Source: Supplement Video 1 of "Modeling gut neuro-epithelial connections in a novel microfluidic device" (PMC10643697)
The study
The authors build a two-compartment device to culture enteric neurons next to intestinal epithelial cells. Dissociated myenteric plexus cells from the small intestine of Avil-CreERT2::tdTomato mice (neurons and glia) go in one compartment; epithelial cells from human colon organoids go in the other, seeded 24 h earlier. Microgrooves 150 µm long and 2.5 µm high join the two.

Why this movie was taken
It follows the live co-culture at the grooves. Red is tdTomato, marking advillin-positive intrinsic primary afferent neurons (IPANs); other cells, including glia, do not carry it. The grey channel appears to be transmitted light. Single panel: the groove band runs down the middle; the neuronal compartment appears to be on the left and the epithelial one on the right (sides inferred, not labelled). Confocal z-stacks, 40x water objective, 37 °C, every 2 h for about 62 h; the clock is printed. The day of culture at 0 h is not stated. Scale bar 50 µm.

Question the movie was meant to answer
How do the IPAN processes and the epithelial cells behave over time, and do they affect one another?

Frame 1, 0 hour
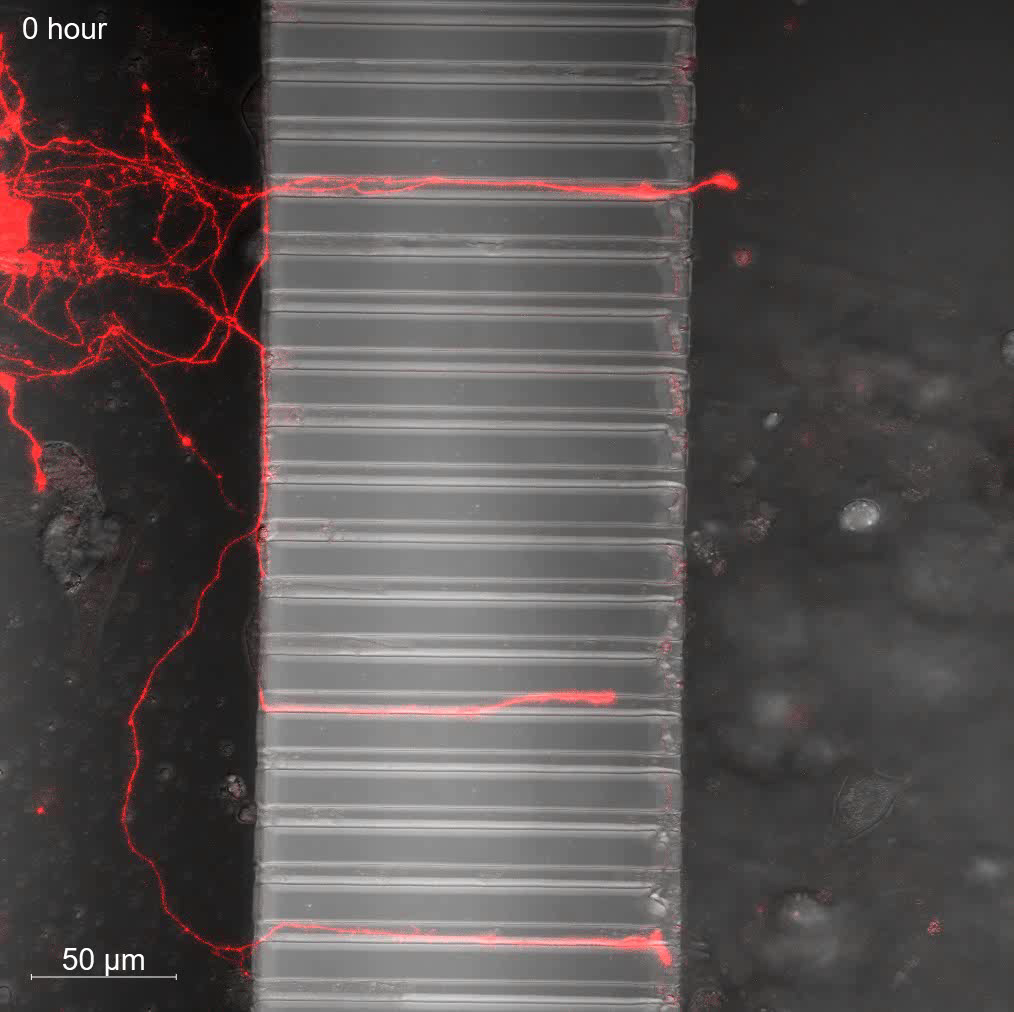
Intrinsic primary afferent neurons (IPANs) are the gut's own sensory cells. Their bodies sit in enteric ganglia, and their processes run to the mucosa, where they sense stretch and epithelial signals such as serotonin. Here tdTomato stands for advillin, which the authors use as an IPAN marker; other work finds advillin in adult enteric neurons generally (PMC6135988), so some labelled cells may not be sensory. The 2.5 µm-high grooves should hold back most cell bodies but let thin neurites through, so contact with the epithelium must be made by outgrowing processes. The movie can show whether they cross and how each partner behaves; whether one influences the other is harder to prove without single-culture controls.

At 0 h outgrowth is already well advanced. tdTomato fills a dense mass, probably clustered somata, which sends out a branching, beaded, partly bundled network. Several neurites turn at the barrier and follow its wall, which suggests guidance by contact with the edge, as known for axons in other microchannels (PMC11497309). Processes occupy three grooves: one has emerged about 15 µm into the epithelial compartment, one has reached the exit, and one is still inside. Their thickened ends are probably growth cones, though a single frame cannot show that they are advancing. An unlabelled spread cell in the neuronal compartment may be glial. Across the barrier, the presumed epithelial cells are sparse, some rounded or out of focus, with no continuous sheet and no clear contact with the emerged tip.

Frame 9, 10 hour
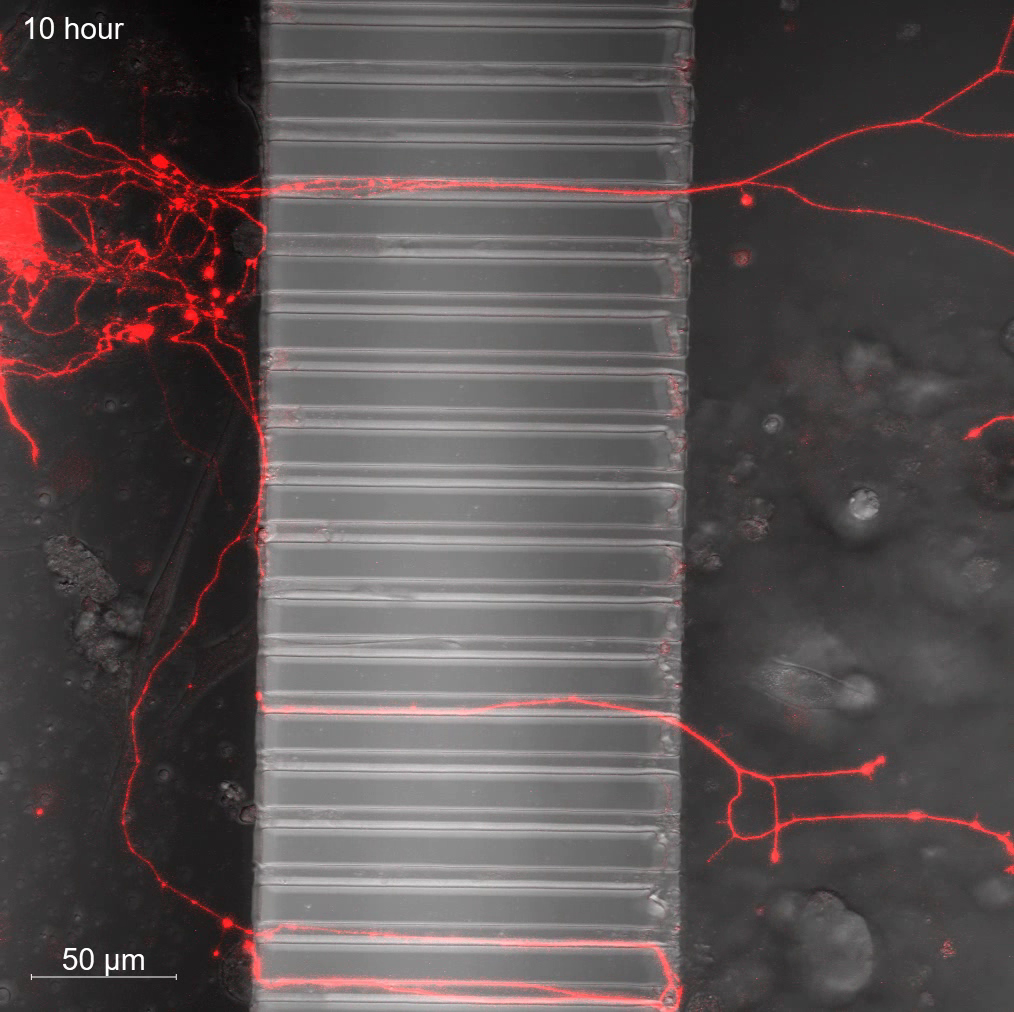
The IPAN processes are advancing, and the thickened ends are now confirmed as growth cones. The uppermost neurite splits soon after emerging; its growth cone advances about 14 µm/h at first, then its two leading branches cover about 28 and at least 37 µm/h and leave the field by 6 h, while a side branch is pruned to a bulb. The middle one clears its groove and bifurcates repeatedly; one branch stalls after 6 h while a sibling reaches the field's edge by 10 h, so branches probably explore before some are extended. The third turns along the exit wall, enters the neighbouring groove and returns to the neuronal side by about 6 h, so edge guidance alone can carry an axon away from these sparse epithelial cells. A further tip enters from the far edge by 8 h and stalls.

Behind them, neurites draw into tauter bundles with large tdTomato-filled swellings, and a thin side branch fades. Tension and bundling could explain this; retraction, local degeneration or moving somata are alternatives.

Unlabelled cells move too. One on the epithelial side crawls to the barrier and back, passing the middle growth cone near 4 h without proven contact. In the neuronal compartment a spindle lies along the looping neurite, and an unlabelled process, perhaps glial, fills about the first 45 µm of a groove that holds no tdTomato. A rounded presumed epithelial body enlarges, but no sheet forms.

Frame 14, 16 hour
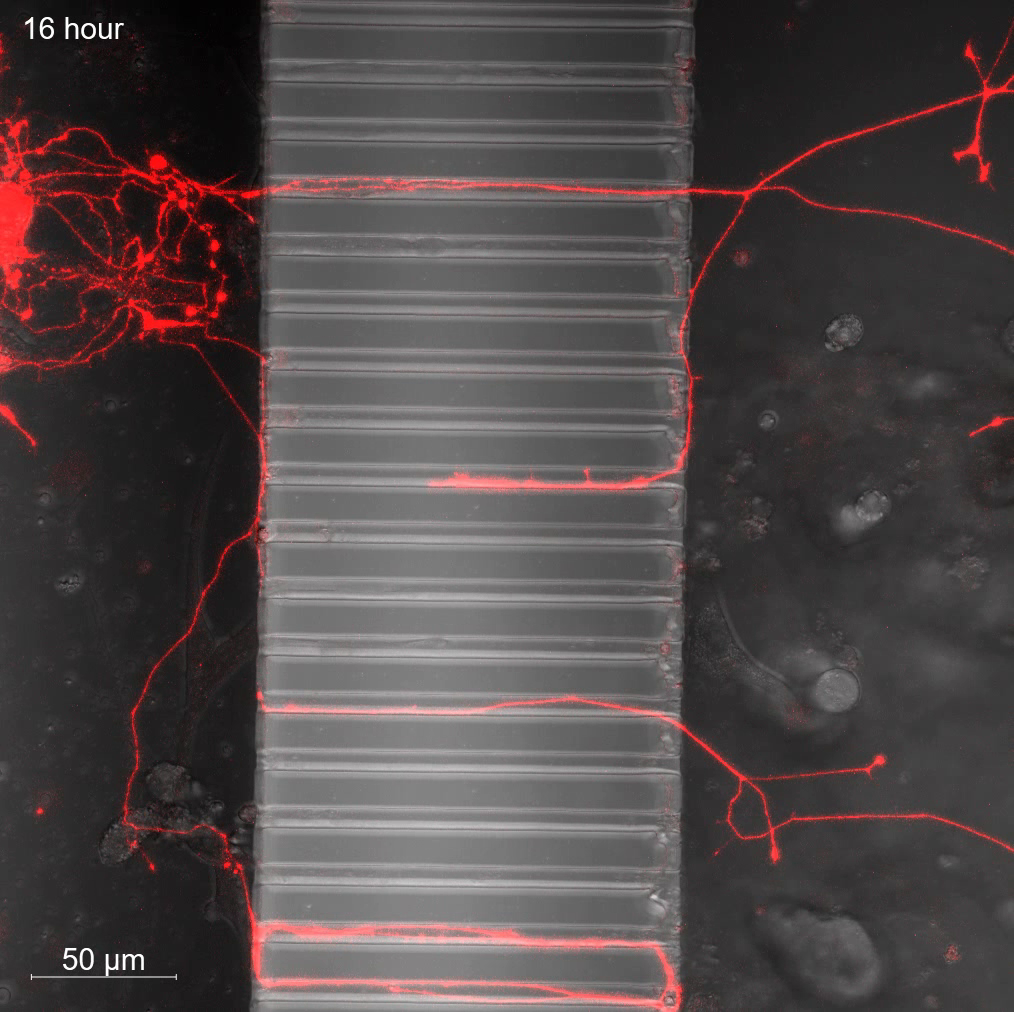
The IPANs are now growing by new branching and redirection, not just extension. A tdTomato-filled swelling beside the uppermost axon's first fork precedes a new branch there by 14 h. Its growth cone reaches the barrier, follows it, then enters an empty groove backwards, covering roughly 110 µm from 14 to 16 h. The other 14 h tip leaves only a short spur, suggesting selection between competing branches. Confinement probably speeds and guides growth; this U-turn again argues against strong epithelial attraction. Farther out, a fork shifts outward, perhaps by zippering or tension, and sprouts new growth cones by 16 h.

The middle axon's two short tips remain stalled. On the neuronal side, tdTomato thickens along the wall above the groove where the third axon came back, and a broad-ended process enters that axon's original groove by 14 h and advances about 60 µm by 16 h. It is probably the same axon closing a circuit along its own shaft, though a new axon joining there would look alike.

Several thin neuronal processes disappear. By 14 h the looping IPAN neurite bends and its lower leg lifts, just as a drifting unlabelled clump settles on it and a spread, perhaps glial, cell reaches its lower leg; either could be pulling. Across the barrier, an unlabelled spread cell extends toward the grooves by 14 h, then changes shape; no sheet or clear neuronal contact forms.

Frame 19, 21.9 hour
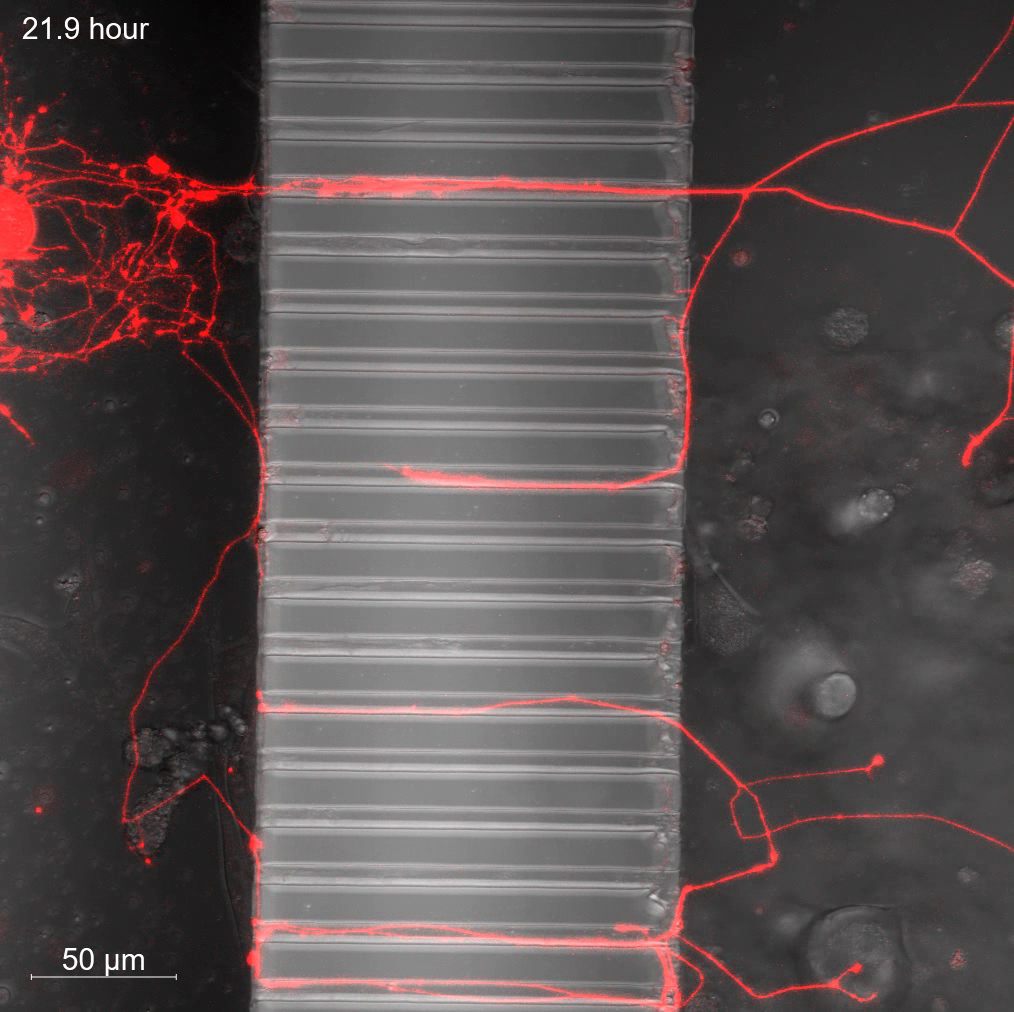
The IPANs are turning single pioneer axons into connected, shared paths. By 18 h the sprout from the outermost upper fork reaches its sister axon, which kinks and later thickens; the kink suggests adhesion under tension, but a synapse cannot be inferred. By 20 h, neurites in the lower grooves finally push out of the exit. By 21.9 h one bridges to the middle axon's stalled tip, while another grows about 50 µm in 2 h and forks over a large, presumed epithelial body. This is the first plausible neuron-epithelium contact, though overlap at different depths, or chance, would look the same.

The backward-growing cone gains about 15 µm by 18 h, then stalls, so confinement alone does not sustain growth. In the upper groove, tdTomato broadens and brightens, probably as follower axons join the pioneer. In the neuronal compartment, two neurites straighten and converge, and the one on the clump is drawn into a taut V, supporting tension and zippering.

The unlabelled spread cell elongates to a spindle by 20 h, then shortens; still no sheet forms.

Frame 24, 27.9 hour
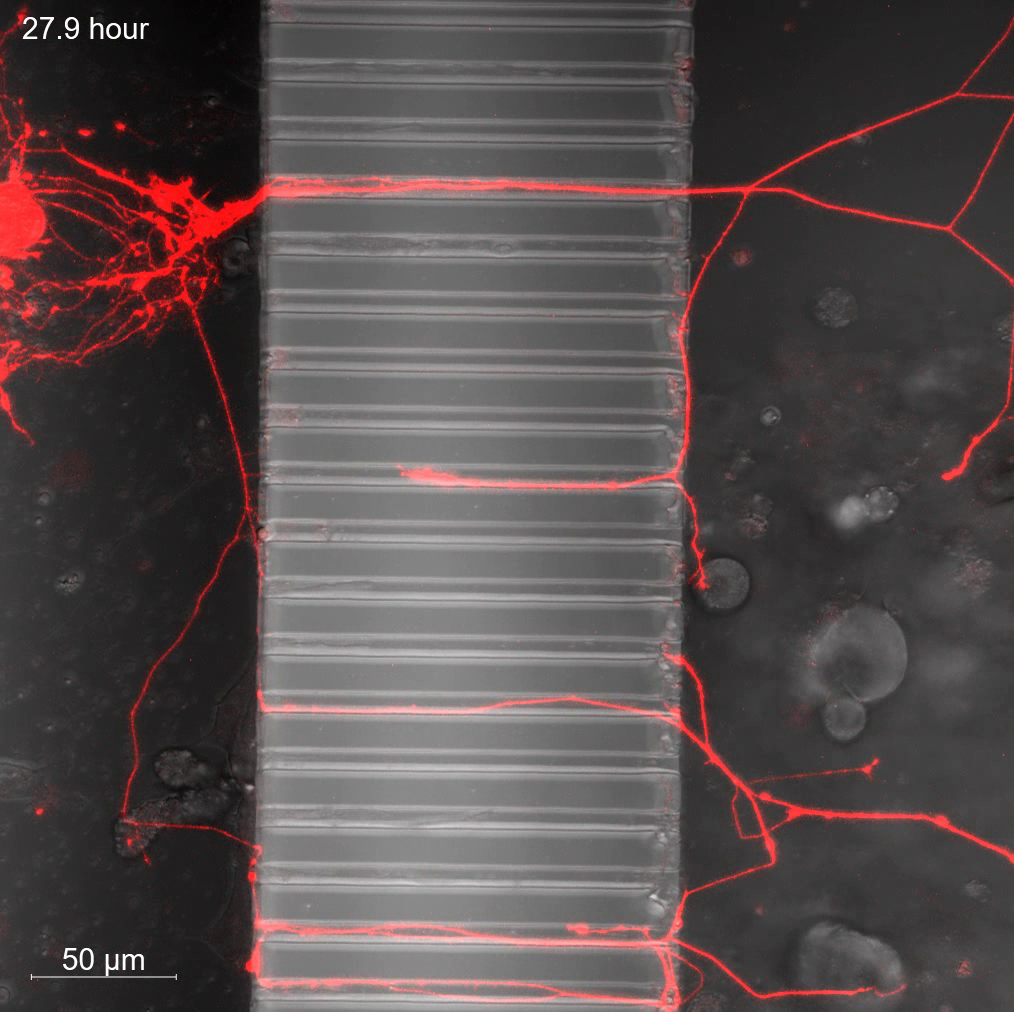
The IPANs are consolidating exploratory neurites into shared cables, and sprouts are still exploring. From 23.9 h, tdTomato-filled swellings gather at the upper groove's mouth. By 27.9 h the web narrows to a thick funnel there and the two neurites reaching the barrier have become one taut strand. In cultured olfactory axons shafts zipper when adhesion overcomes tension (PMC5478281), so adhesion probably merges these neurites while a shared pull keeps them straight. On the clump, the V has relaxed into an arc, probably because an attachment let go.

Across the barrier, a process thickens the middle axon back toward the grooves by 25.9 h and reaches the next groove exit by 27.9 h; it probably came over the earlier bridge. The outer branch thickens first at the field's edge, perhaps from an axon growing inward.

From the U-turn, a new branch grows about 38 µm after 25.9 h, ending beside a rounded cell where the unlabelled spindle lay. The spindle may have rounded for division or detachment, or another cell arrived; cause cannot be assigned. The lower neurite loses its fork but stays by its epithelial body, which changes shape. The backward cone remains stalled. In a groove without tdTomato, an unlabelled process now reaches about 85 µm in, so cells other than labelled neurons also enter the grooves.

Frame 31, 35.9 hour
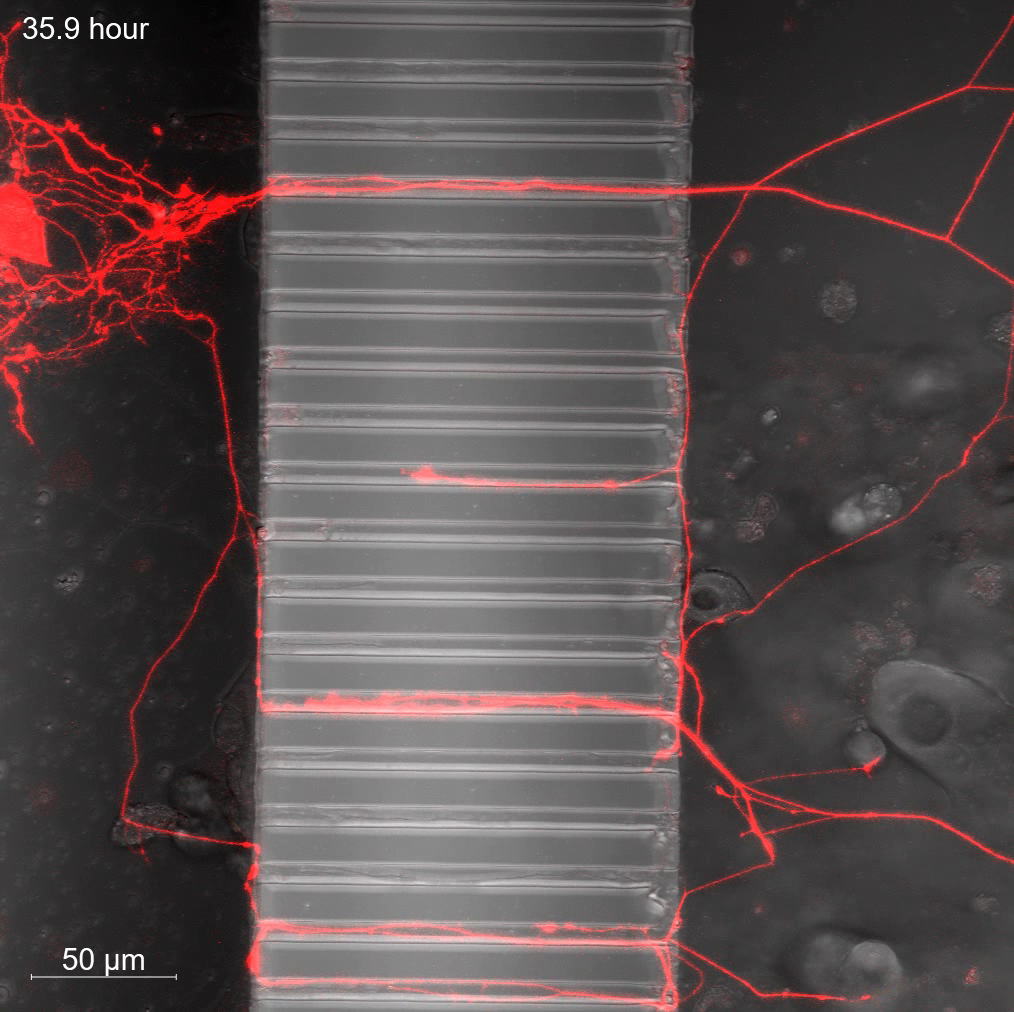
The IPAN neurites are closing their epithelial-side branches into a mesh. By 29.9 h the U-turn branch has passed the rounded cell and followed the wall to the middle groove's exit. The outer process pauses until 29.9 h, then accelerates, covering about 75 µm between 31.9 and 33.9 h and joining the wall-following neurites. Neurite adhesion and the wall probably guide this more than any epithelial cue.

In the middle groove, thickening starts near the exit at 29.9 h and spreads toward the neuronal side, so probably another process is growing backward there. The link to the stalled upper backward cone thins, perhaps as resources shift elsewhere. The neuronal funnel loosens and one neurite kinks, so tension has partly relaxed.

The rounded cell respreads, then rounds again without visible division or loss, making reversible rounding likelier. A large, presumed epithelial cell settles and flattens, showing a dark oval about 18 µm wide. That is large for a nucleus, so it may be a strongly flattened nucleus or a vacuole. The cell moves toward the middle axon's outer branch, while a small neighbour moves against a stationary neurite tip. That contact is cell-driven; no response or epithelial sheet is evident.

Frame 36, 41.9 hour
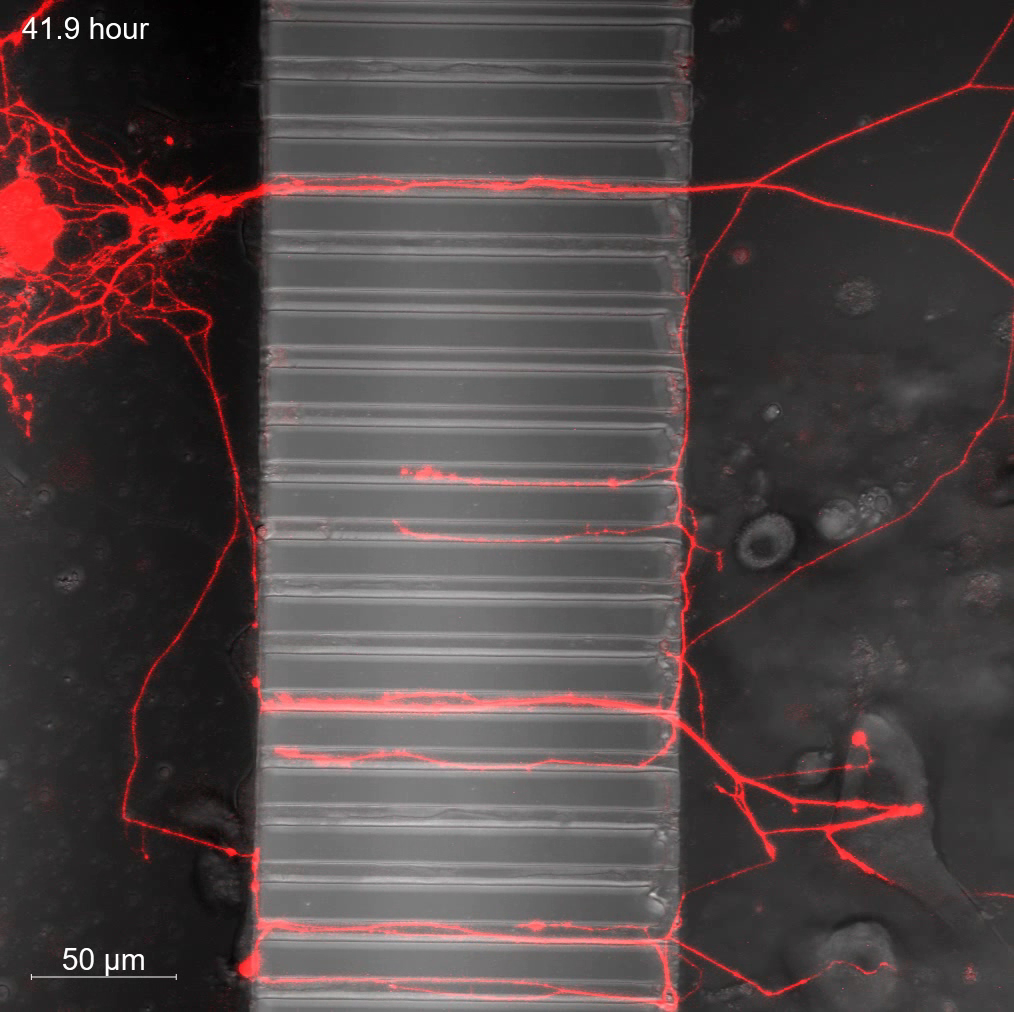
The IPANs keep sending sprouts back toward their own side, while one long axon is remodelled beside epithelial-type cells. From the wall-following bundle, one process backs into the groove below the middle one, covering about 70 µm by 37.9 h and nearly crossing by 41.9 h. Another enters an upper empty groove and advances about 20 µm/h. Walls still seem to outweigh epithelial attraction.

By 37.9 h the middle axon's outer branch kinks sharply at an existing bend, where the large, presumed epithelial cell has moved over it, and the axon beyond looks slack and displaced. It then thickens into a hairpin, with a tdTomato gap before a faint remnant. Probably the axon lost tension, partly retracted or broke; the cell may have pulled it, but coincidence remains possible. The cell also advances over the nearby stationary tip, which swells and, by 41.9 h, ends in a bulb displaced about 10 µm along the cell; the small neighbour moves off.

The reversibly rounding cell draws in its margin, and the neurite bent around it straightens by 37.9 h, before the cell leaves the wall by 39.9 h; this supports mechanical coupling.

In the neuronal compartment, the clump leaves the neurite's corner, yet the bend persists, so the substrate probably anchors it now.

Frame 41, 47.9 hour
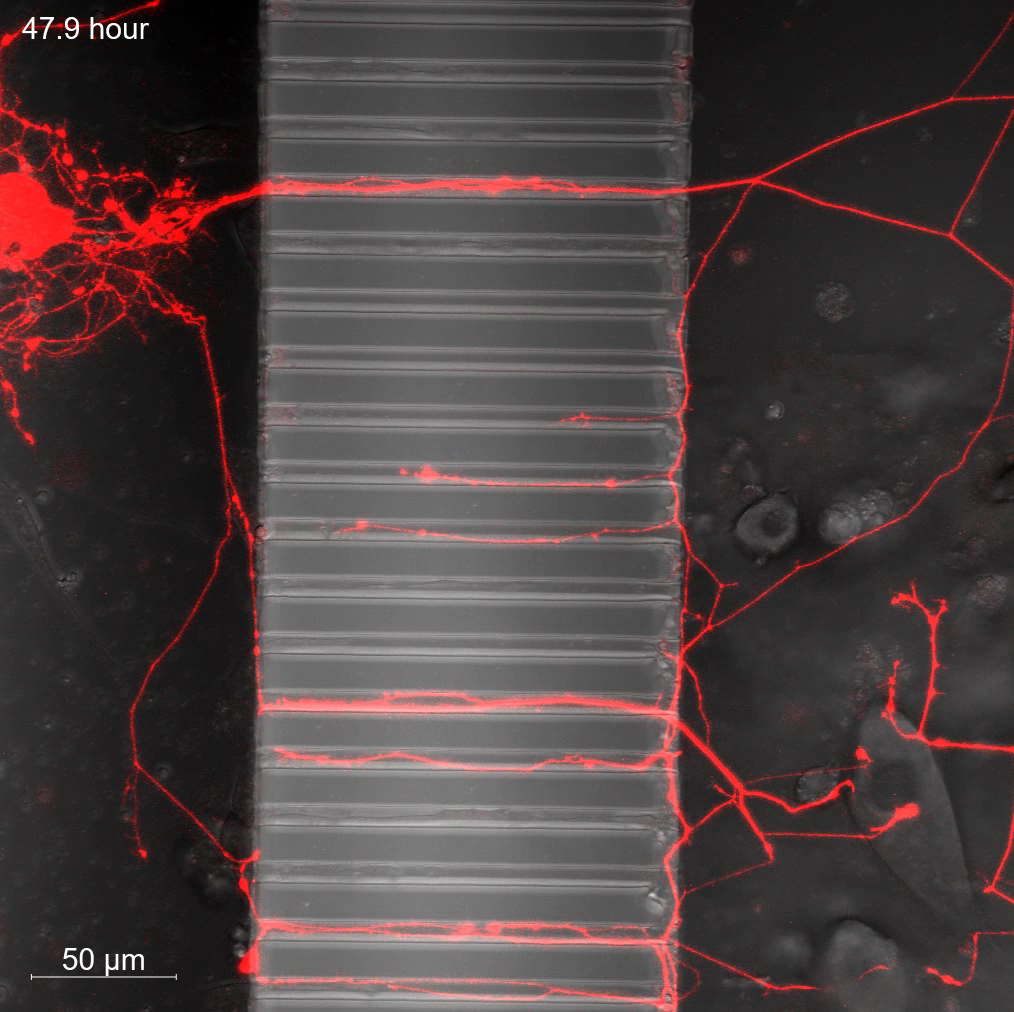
The IPANs are losing parts of the arbor that lie on epithelial-type cells while fresh axons grow into the same ground from beyond the field. The hairpin over the large, presumed epithelial cell opens by 43.9 h as its upper limb draws back roughly 25 µm to the cell's edge. A thin strand still links the limbs at 45.9 h and is gone by 47.9 h, while the lower limb keeps a swollen end on the cell and the faint remnant vanishes. At 43.9 h the lower neurite also shows a tdTomato gap, leaving its end as a separate segment on the lower epithelial body. Breakage with retraction, perhaps as cells move, fits both, though a segment too thin to see cannot be excluded.

Thick processes enter from the far edge from 43.9 h. One branches by 47.9 h, sending a growth cone about 50 µm past the cell while another branch touches its upper margin. Overlap is plausible contact, but the longer branch bypasses the cell.

One backward sprout gains roughly 24 µm by 45.9 h, then slips back slightly; another enters an empty groove and covers about 40 µm in 2 h. A wall-following process links the lower and middle bundles.

In the neuronal compartment, the anchored bend slides and leaves a trailing branch, so its attachment is only partial. Round swellings multiply near the somata, perhaps through remodelling or early degeneration. Still no epithelial sheet forms.

